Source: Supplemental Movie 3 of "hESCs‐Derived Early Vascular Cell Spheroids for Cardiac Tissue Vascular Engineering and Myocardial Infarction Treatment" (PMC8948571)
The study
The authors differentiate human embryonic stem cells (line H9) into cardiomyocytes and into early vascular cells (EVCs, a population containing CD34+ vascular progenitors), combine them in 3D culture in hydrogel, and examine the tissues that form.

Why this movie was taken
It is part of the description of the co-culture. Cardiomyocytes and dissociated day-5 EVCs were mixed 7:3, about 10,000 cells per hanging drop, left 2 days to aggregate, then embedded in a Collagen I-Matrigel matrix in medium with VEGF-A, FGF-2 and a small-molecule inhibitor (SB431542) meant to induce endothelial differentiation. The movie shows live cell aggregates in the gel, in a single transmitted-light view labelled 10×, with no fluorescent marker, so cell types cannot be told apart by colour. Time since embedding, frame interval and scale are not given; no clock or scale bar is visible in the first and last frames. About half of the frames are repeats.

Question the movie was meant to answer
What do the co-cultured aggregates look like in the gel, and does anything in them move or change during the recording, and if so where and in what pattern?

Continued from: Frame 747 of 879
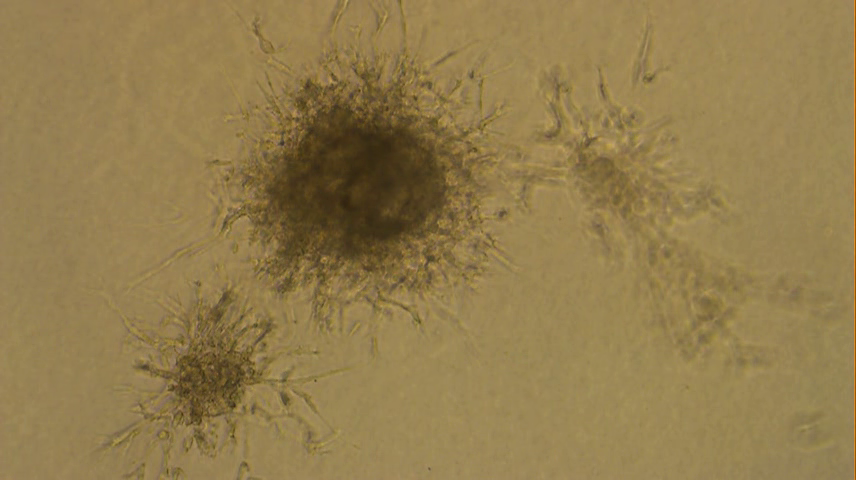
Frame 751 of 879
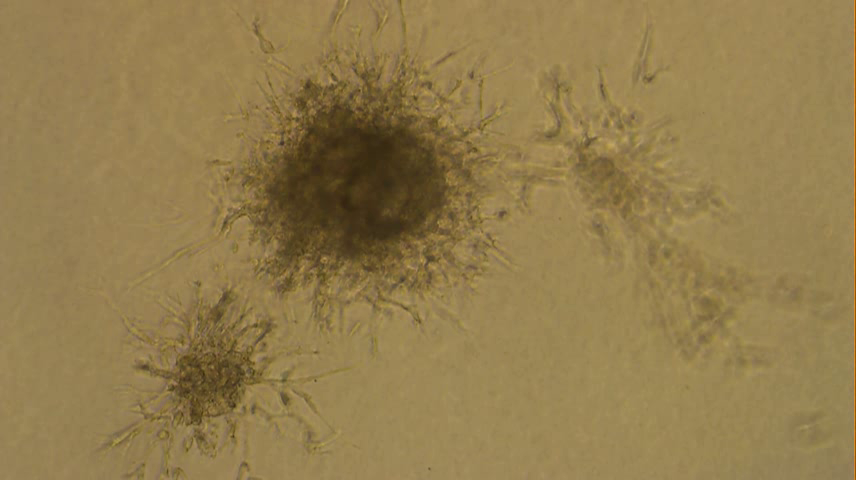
The smaller aggregate finishes relaxing from its latest beat, and its cells regain their resting spacing by about frame 751. The large aggregate and the looser head are at rest, and the bridging strands and sprouts stay in place.

The thin spot and the dark mottling in the large core lose sharpness within a single step, but this is not a contraction. The core's rim and the mantle do not move inward at all, whereas every real beat of this aggregate has drawn in the mantle from all sides. A compression refresh explains it.

The large aggregate therefore remains silent, with about 260 frames since its last peak.

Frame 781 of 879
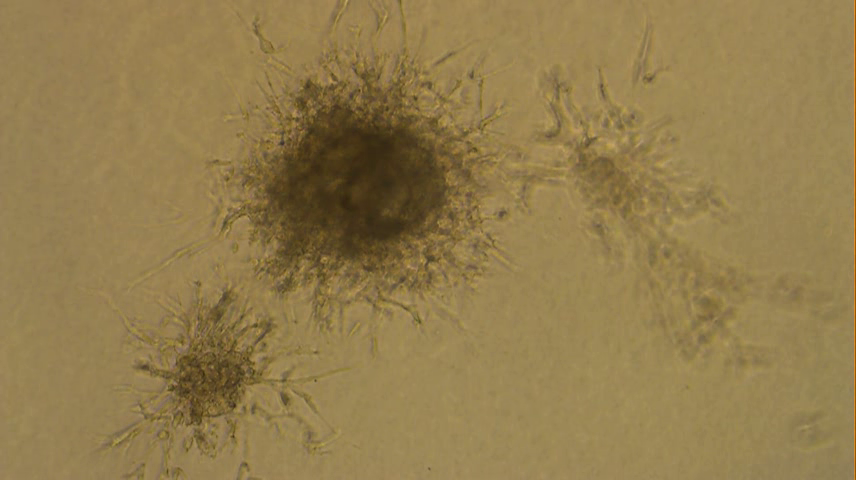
All three bodies rest over this interval, with no contraction, sprout growth or retraction. The smaller aggregate and the looser head have relaxed after their beats near frames 739 and 703 and are not due yet. Their cells, and the strands and processes that moved with those beats, are back at their resting places.

The large aggregate's silence is the notable feature. About 290 frames have passed since its last peak, compared with 178 and 186 between its earlier beats. Stem-cell-derived cardiac tissue often beats irregularly, and here a dominant pacemaking cluster may have slowed or failed to capture the rest of the mass. Without voltage or calcium imaging the level of the failure cannot be told.

The core's mottling recovers its crispness without any movement of its rim, as expected after a compression change.

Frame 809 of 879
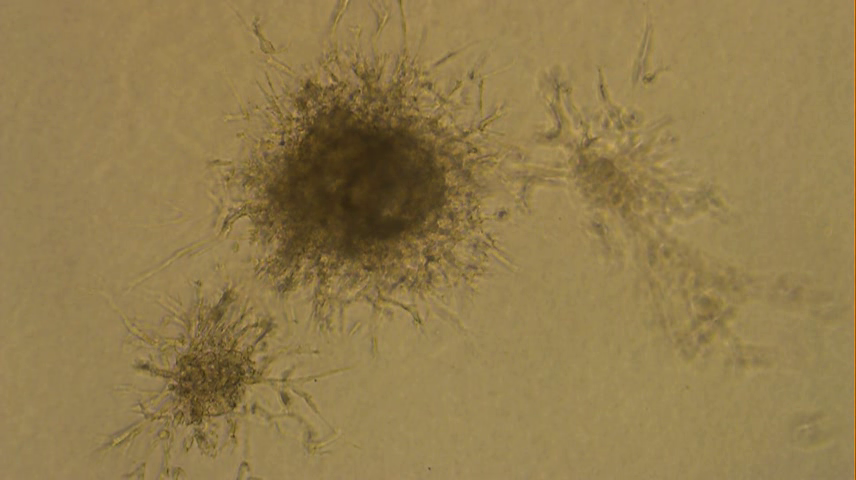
The looser head and the large aggregate start to contract almost together at the end of this interval. The head's cells begin moving inward at about frame 806 and are near full shortening at 809. The large aggregate starts at about 808 and has covered more than half of its inward movement by 809. This ends its long pause, with 322 frames between this start and its last.

The head leads by only about two frames. Its pull may have helped to trigger a large aggregate that was overdue, since stretch can excite cardiomyocytes, but earlier head beats tugged on the same flank without effect, so chance coincidence remains possible.

Near frame 791 the tissue shifts faintly toward the gel beyond the smaller aggregate, as it did near 645, again without any visible body shortening. This fits the same outside source.

The core's softening near 786 to 790 has no inward movement of the mantle and is not a beat. The softening at the very end does accompany the contraction. Sprouts neither grow nor retract.

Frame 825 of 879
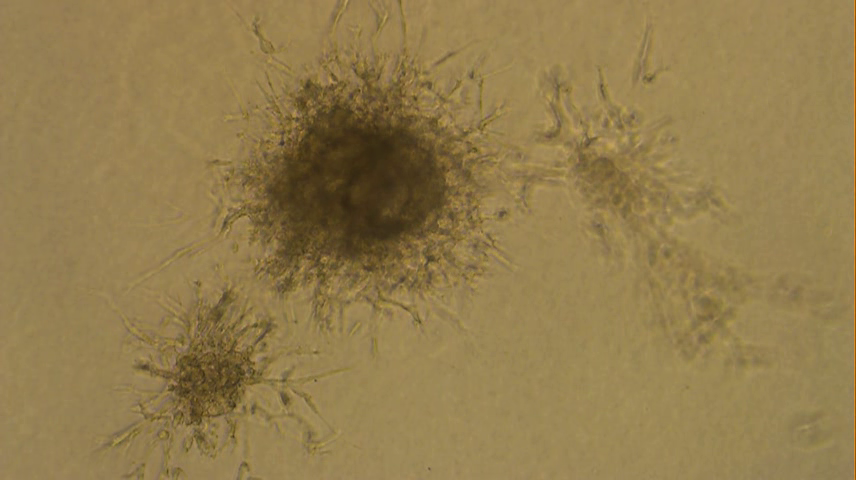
The large aggregate and the looser head contract at the same time. The large aggregate's mantle is furthest inward near frames 813 to 815 and the head's cells are closest near 811 to 813. Both are half relaxed by about 820 and nearly back in place by 825. The size and centre of each contraction match their earlier solo beats, so the large aggregate's long pause did not weaken it.

The bridging strands show what happens when both ends pull. In earlier beats they slid toward whichever body was shortening. This time they hardly move along their length at the peak and are displaced mainly sideways, as the two opposing pulls nearly cancel. They are probably under more tension here than at any earlier time.

The smaller aggregate does not beat. It is dragged bodily toward the large one and returns, its cells evenly spaced.

The alternation of the core's thin spot within these frames is a by-product of this single beat, not a rapid twitching rhythm. No sprout grows or detaches.

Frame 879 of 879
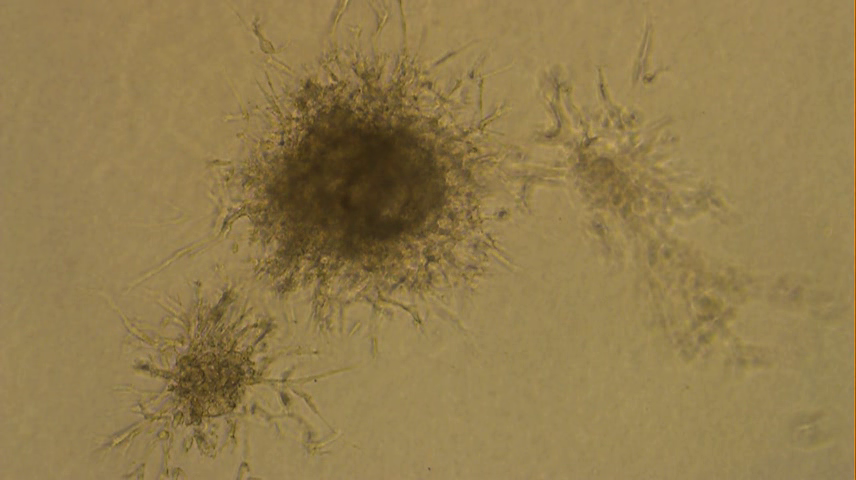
All three bodies rest to the end of the recording, after the last traces of the shared beat fade within the first few frames. Compact cores, radially invaded mantles, strands and sprouts are where they were at the start, with no growth, retraction or joining.

Across the movie the tissue does both things the co-culture was meant to combine. It carries long sprouts into the gel, and its cardiomyocytes beat in three places: four times in the large aggregate, five in the smaller one and seven in the looser head. Each contraction is small, about 1% of the body's radius, but it is strong enough to drag neighbouring tissue and the bridging strands, which recoil elastically.

The rhythms differ and their order changes, so the bodies are linked mechanically but not steadily synchronised. The strands evidently do not provide reliable electrical coupling, as would be expected if they are endothelial or stromal rather than cardiomyocyte bridges. Without markers their identity, and any perfusable lumen, remain untested.

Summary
Human cardiomyocytes and early vascular cells have formed compact bodies that beat spontaneously and have already invaded the collagen-Matrigel. The largest aggregate has a dense core inside a mantle of branched processes, a smaller neighbour has relatively longer sprouts, and strands span toward a looser group. VEGF-A and FGF-2 generally drive vascular progenitors to sprout, and blocking TGF-β/activin receptors with SB431542 favours endothelial fate, so the sprouts are probably endothelial.

Each body shortens quickly toward its own centre and relaxes more slowly, in about 20 frames altogether. The large aggregate peaks near frames 127, 305, 491 and 813; the smaller near 155, 297, 449, 601 and 739; the looser head near 33, 175, 313, 453, 569, 703 and 811. The inward movement is only about 1% of each body's radius, easy to miss between stills. It drags neighbouring tissue and strands, which recoil. No sprout visibly grows or retracts, as expected in a short recording.

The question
The movie answers the question well. The aggregates are compact bodies with radial cellular processes, plus a looser group partly out of focus. They beat, and the beating is local: three separate centres contract, each repeatedly at the same place and to a similar extent.

The pattern is not steadily synchronised. Peaks are 178 to 186 frames apart in the large aggregate, apart from one pause of 322, 138 to 152 in the smaller, and 108 to 142 in the looser head. The firing order changes from round to round, and only near frames 806 to 825 do two bodies contract together. Rates in real time are unknown because the frame interval is not given. Texture changes in the large core without inward movement of its rim, such as the one at frame 751, come from video compression. Cell identity in the sprouts is not shown.

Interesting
1. The bodies are coupled mechanically but not kept in step. Each large-aggregate beat drags the smaller aggregate as one piece (127, 305, 491, 813), and the strands slide toward whichever body is shortening (305 compared with 313), yet the dragged body usually does not fire. In other work, cardiac spheroids without direct contact could synchronise through a shared mechanical support [PMC8313529], so the near-simultaneous start at 806 to 808 could be an early case or chance. Confidence is high for the dragging, low for triggering. Longer recording with calcium imaging, before and after cutting the strands, would test it.

2. The large aggregate skips the beat expected near frame 670 and then contracts at full size. A pacemaking cluster may have paused, or conduction may have failed. The pause is clear, the cause a guess. Voltage or calcium imaging would show whether excitation occurred without contraction.

3. The tissue also shifts faintly toward the gel beyond the smaller aggregate near frames 49, 195, 357, 645 and 791, with no centre in view. A fourth beating body outside the field probably causes it. Confidence is moderate, since the intervals are mostly near 146 frames or twice that, but the source is unseen. A wider field would settle it.

4. The large aggregate's contraction converges on the flank facing the smaller aggregate instead of the middle of its core. Cardiomyocytes may be enriched there, or the gel may hold the other side more firmly. The site is the same in each beat, but the cause is unknown. Troponin T and CD31 staining of the same aggregate would separate these.

